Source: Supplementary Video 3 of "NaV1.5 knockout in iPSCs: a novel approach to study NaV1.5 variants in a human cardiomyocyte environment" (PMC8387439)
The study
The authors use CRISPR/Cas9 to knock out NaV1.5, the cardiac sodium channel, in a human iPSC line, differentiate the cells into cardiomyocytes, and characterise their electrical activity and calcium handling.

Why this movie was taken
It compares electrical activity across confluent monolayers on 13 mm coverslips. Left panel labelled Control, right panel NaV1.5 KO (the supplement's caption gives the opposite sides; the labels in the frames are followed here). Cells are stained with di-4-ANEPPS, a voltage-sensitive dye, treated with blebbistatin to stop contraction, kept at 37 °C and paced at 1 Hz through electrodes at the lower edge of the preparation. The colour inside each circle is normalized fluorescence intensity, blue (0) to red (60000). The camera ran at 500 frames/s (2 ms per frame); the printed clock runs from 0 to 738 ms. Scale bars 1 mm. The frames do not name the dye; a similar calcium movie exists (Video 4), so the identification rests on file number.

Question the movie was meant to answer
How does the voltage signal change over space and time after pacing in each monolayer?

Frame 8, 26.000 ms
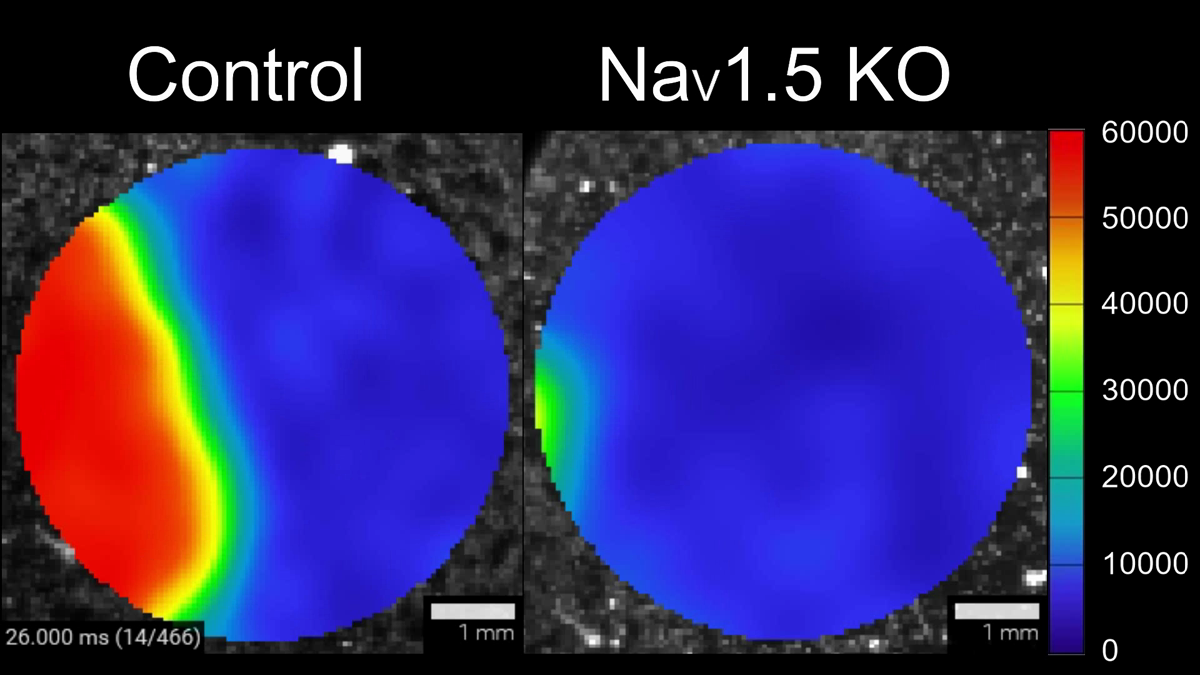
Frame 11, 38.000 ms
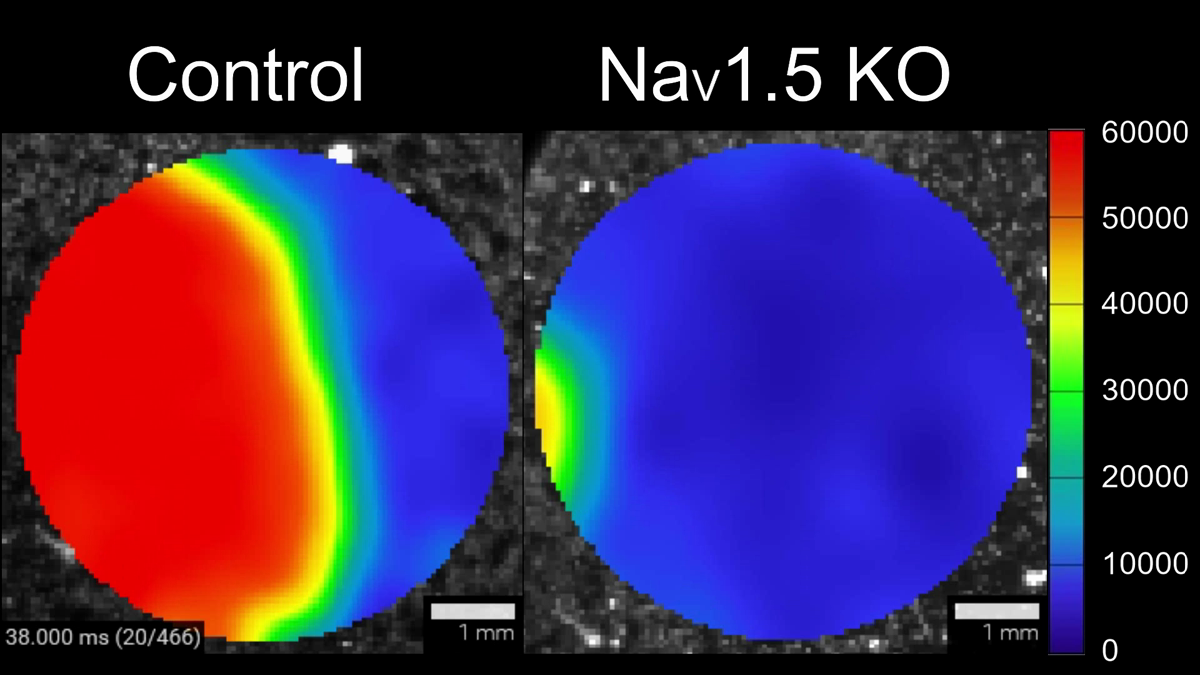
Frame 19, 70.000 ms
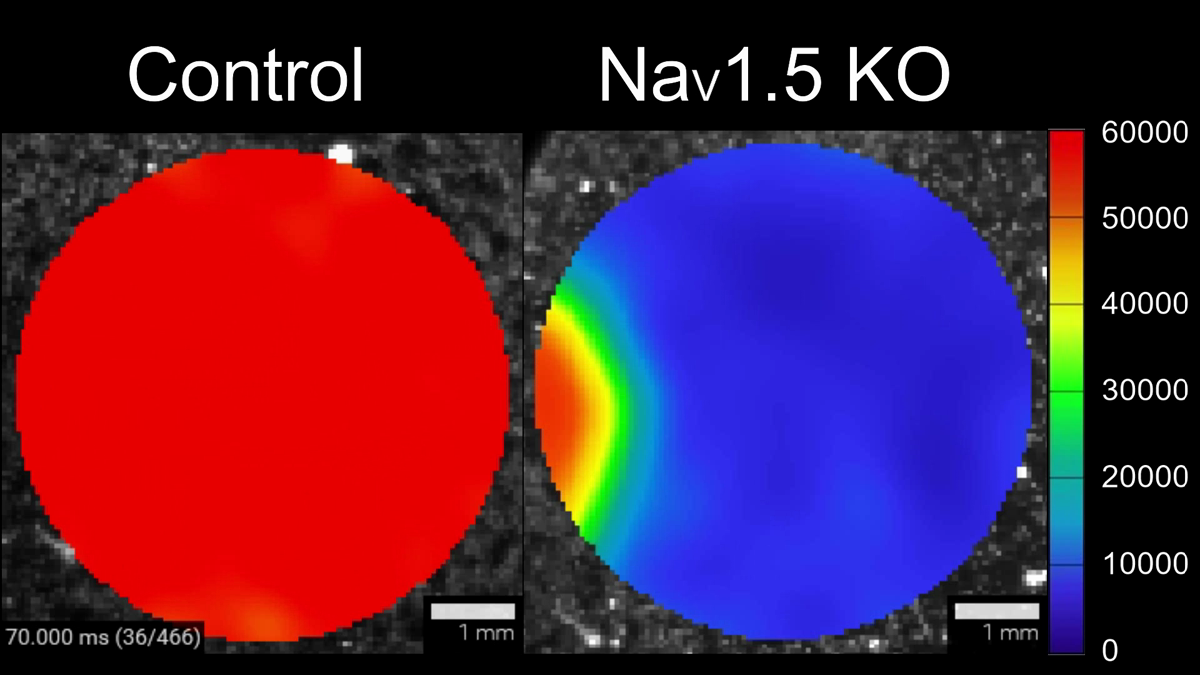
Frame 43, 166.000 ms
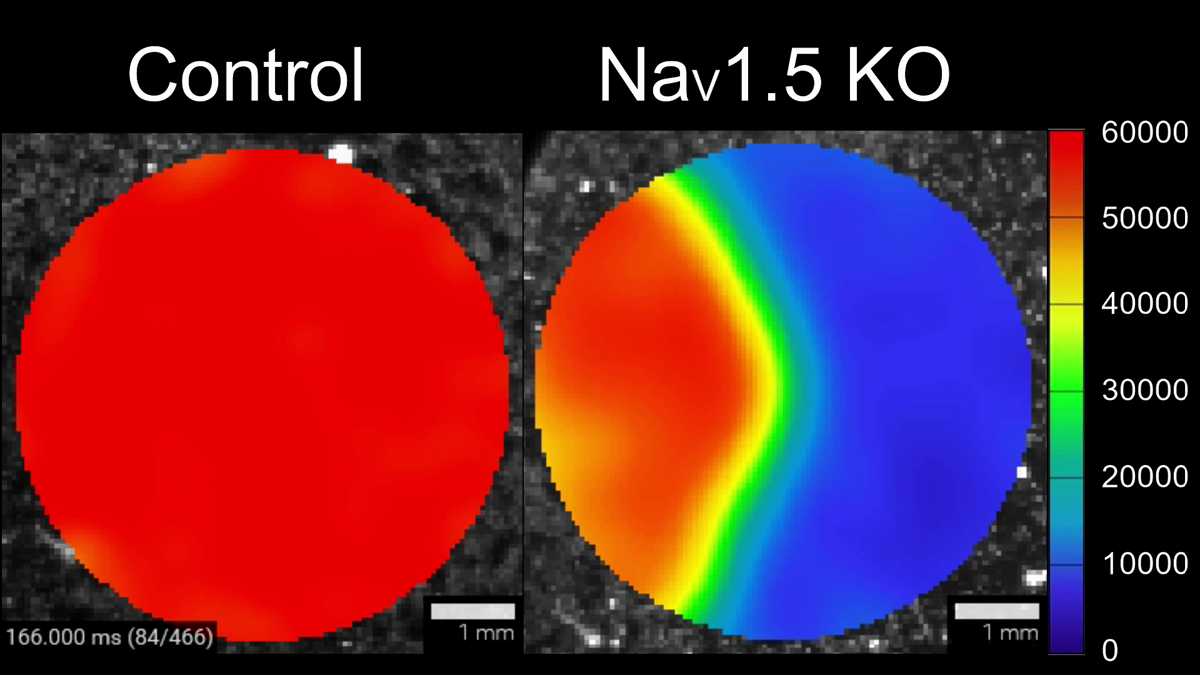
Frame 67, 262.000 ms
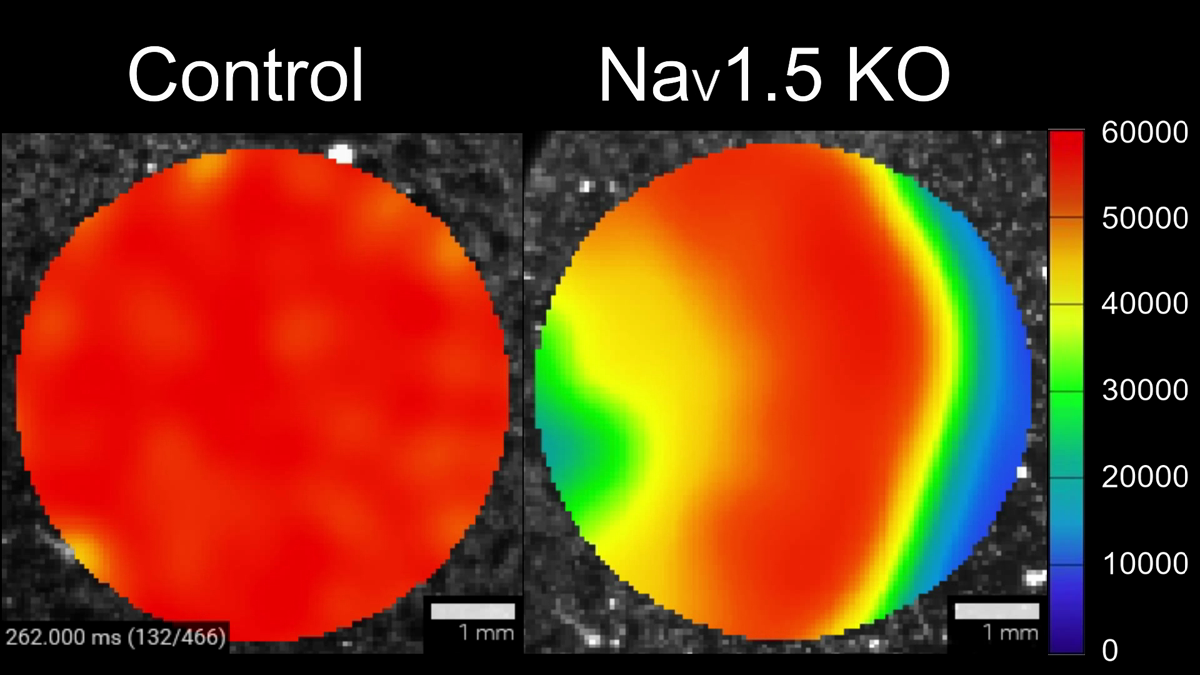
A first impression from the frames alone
The slow knockout front is no wider than the fast control front, suggesting weaker cell coupling as well as a slower upstroke. Seen: between the same low and high voltage contours, both fronts are roughly 0.7 mm wide by the scale bar, although the knockout moves at about 2 cm/s and the control at about 12 cm/s. Established: in simple excitable-wave theory, speed scales with the square root of coupling divided by rise time, and front width with the square root of coupling times rise time. Inference: if only the upstroke slowed, a six-fold slower front should be about six times wider. If only coupling fell, it should be narrower with an unchanged rise time. Equal width would fit both changing. Smoothing may set the apparent width in both sheets, and a very fast true control upstroke would remove the argument, so this is a lead, not proof.

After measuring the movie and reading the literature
Front width here cannot reveal cell coupling
In one movie, the slow wave in a heart-cell sheet lacking the main sodium channel looks as wide as the fast wave in a normal sheet, but image smoothing hides so much of the true width that this cannot show whether the cells are less well connected.

What could not be tested comes first: there is no raw data, no coupling measurement and no tetrodotoxin experiment, and only one control and one knockout voltage sheet. The first reader noticed that the knockout front is far slower but no wider, and suggested weaker cell coupling. The observation holds. The step to coupling cannot be made from width.

I converted colour to intensity and timed each pixel. Control ran at 12.5 cm/s and knockout at 2.18, yet the same contours lay 0.690 and 0.683 mm apart. A direct slope measure gave 0.52 and 0.63 mm, so equality is good to about 20%. In the calcium movie the fronts were unequal (0 of 1); the method does not force equality.

Width is uninformative because of smoothing. Resting noise is spread over about half a millimetre, slightly more in the knockout panel. If that is the filter, a perfectly sharp edge would look 0.42 mm wide in control and 0.56 in knockout. In a cable model, cutting coupling two- to eight-fold changed displayed width by at most about 10% in 3 of 3 parameter sets. The paper's knockout rise time, 16.5 ms, is a third of the movie's 48 ms, as blur of a slow wave would give, though its definition is not stated.

Whether coupling fell is another matter, and evidence goes both ways. The knockout fires on calcium current. With coupling fixed, 3 of 18 knockout parameter sets matched both the speed and the displayed width, but with upstrokes below the measured mean. None of 7 sets near the measured upstroke did; all were too fast. With both upstrokes near the measured means, the model slowed 2.4-fold, not 5.7. Speed times rise time from the paper gives 1.12 mm for control and 0.40 for knockout, a narrower knockout front. Both lean towards some loss of coupling, but the model's calcium channels are not fitted to these cells. I put that at 30%.

The reader's rule that slower means wider is also model-dependent: true widths were equal in one matched pair (0.303 mm each) and four-fold different with another control.

The paper plots speed and rise time separately (Fig. 4C, D), never a width, and already proposes connexin dysregulation. The nearest paper opened, PMC6798176, found optical upstroke falling with speed under sodium-channel and gap-junction block alike. What is left as new is small: a caution about reading width in this movie. Measuring coupling directly, or mapping unfiltered data with tetrodotoxin in control sheets, would settle it.

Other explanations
1. Weaker coupling as well as sodium-current loss (about 30%). For: the model speed mismatch with measured upstrokes, the paper's speed x rise product, the authors' own suggestion, and reduced connexin-43 in SCN5A-mutant iPSC cardiomyocytes. Against: no coupling measurement; 3 of 18 fixed-coupling sets still match speed and width; model calcium threshold and kinetics are not fitted to these cells; displayed width is uninformative.
2. Unchanged coupling, calcium-driven firing (about 55%). For: KO action potentials are nifedipine-sensitive and need stronger depolarisation; one matched pair, sodium conductance set to zero at fixed coupling, gave 10.76 to 2.29 cm/s and displayed widths 0.674 and 0.706 mm. Against: the counts above; that control cell was too fast (about 175 mV/ms by the measure in a check, against about 100 measured).
3. The first reader's premise that a slower upstroke alone must widen the front about six-fold. Against: in a pair with both upstrokes near the measured values, the true model widths were equal (0.303 and 0.303 mm) at unchanged coupling. For: with a control lacking strong calcium current the KO front was truly about 4 times wider (0.085 against 0.362 mm), which blur would hide (0.656 against 0.705 mm). So the premise is model-dependent, not refuted. In its own square-root form a 5.7-fold slowing needs a 33-fold longer rise; dV/dt max falls about 7-fold.
4. Both fronts effectively sharp, width all filter (about 5%): a sharp control step would show 0.42, not 0.69 mm, although exposure time and temporal filtering add to it.
5. Colour-scale or clipping artefact (small): three mid-range measures agree within about 20%.

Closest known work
Nearest, opened: PMC6798176 (mouse hearts). Optical upstroke speed falls linearly with conduction speed in ischaemia, flecainide and carbenoxolone alike. Same: upstroke and speed fall together whatever the cause, which implies a near-constant optical width (my inference). Differs: intact heart, drugs, scatter in depth; not a knockout sheet.
PMC7642519 (opened): heterozygous SCN5A-mutant iPSC cardiomyocytes with slower conduction, slower upstroke and reduced connexin-43. Differs: patient mutation, electrode arrays, no front width.
PMC8387439 (source, opened): suggests connexin dysregulation, untested.
PMC4500747 (abstract only): NaV1.5 near gap junctions, possible ephaptic coupling.
Left as new: only that this display shows equal widths at a 5.7-fold speed difference, in one pair of sheets, and that it cannot be read as coupling.

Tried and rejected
- My first draft claimed that unchanged coupling fits closely. Recalibrating both cells to the measured upstrokes weakened it, so it was narrowed.
- Three sets with the original slow calcium gate at higher coupling: one failed to conduct; two ran at 1.3-1.4 cm/s with fronts over 1 mm after blur. Not counted in the 18.
- Fixed-coupling sets with wrong displayed width: 7 of 18, 0.82-1.55 mm. Some controls also misfit after blur: 3 of 8 gave 1.46-1.85 mm, because they lacked the calcium plateau.
- Low-IK1, low-coupling runs gave meaningless speeds and one other run did not propagate in time; repeated with higher IK1 and a shorter cable.
- Subtracting blur in quadrature (0.55 mm control, 0.38 mm KO left) depends too much on kernel and exposure to give true widths.
- Decoded baseline values were not used for noise because the decoder quantises at both ends; the green channel was used.

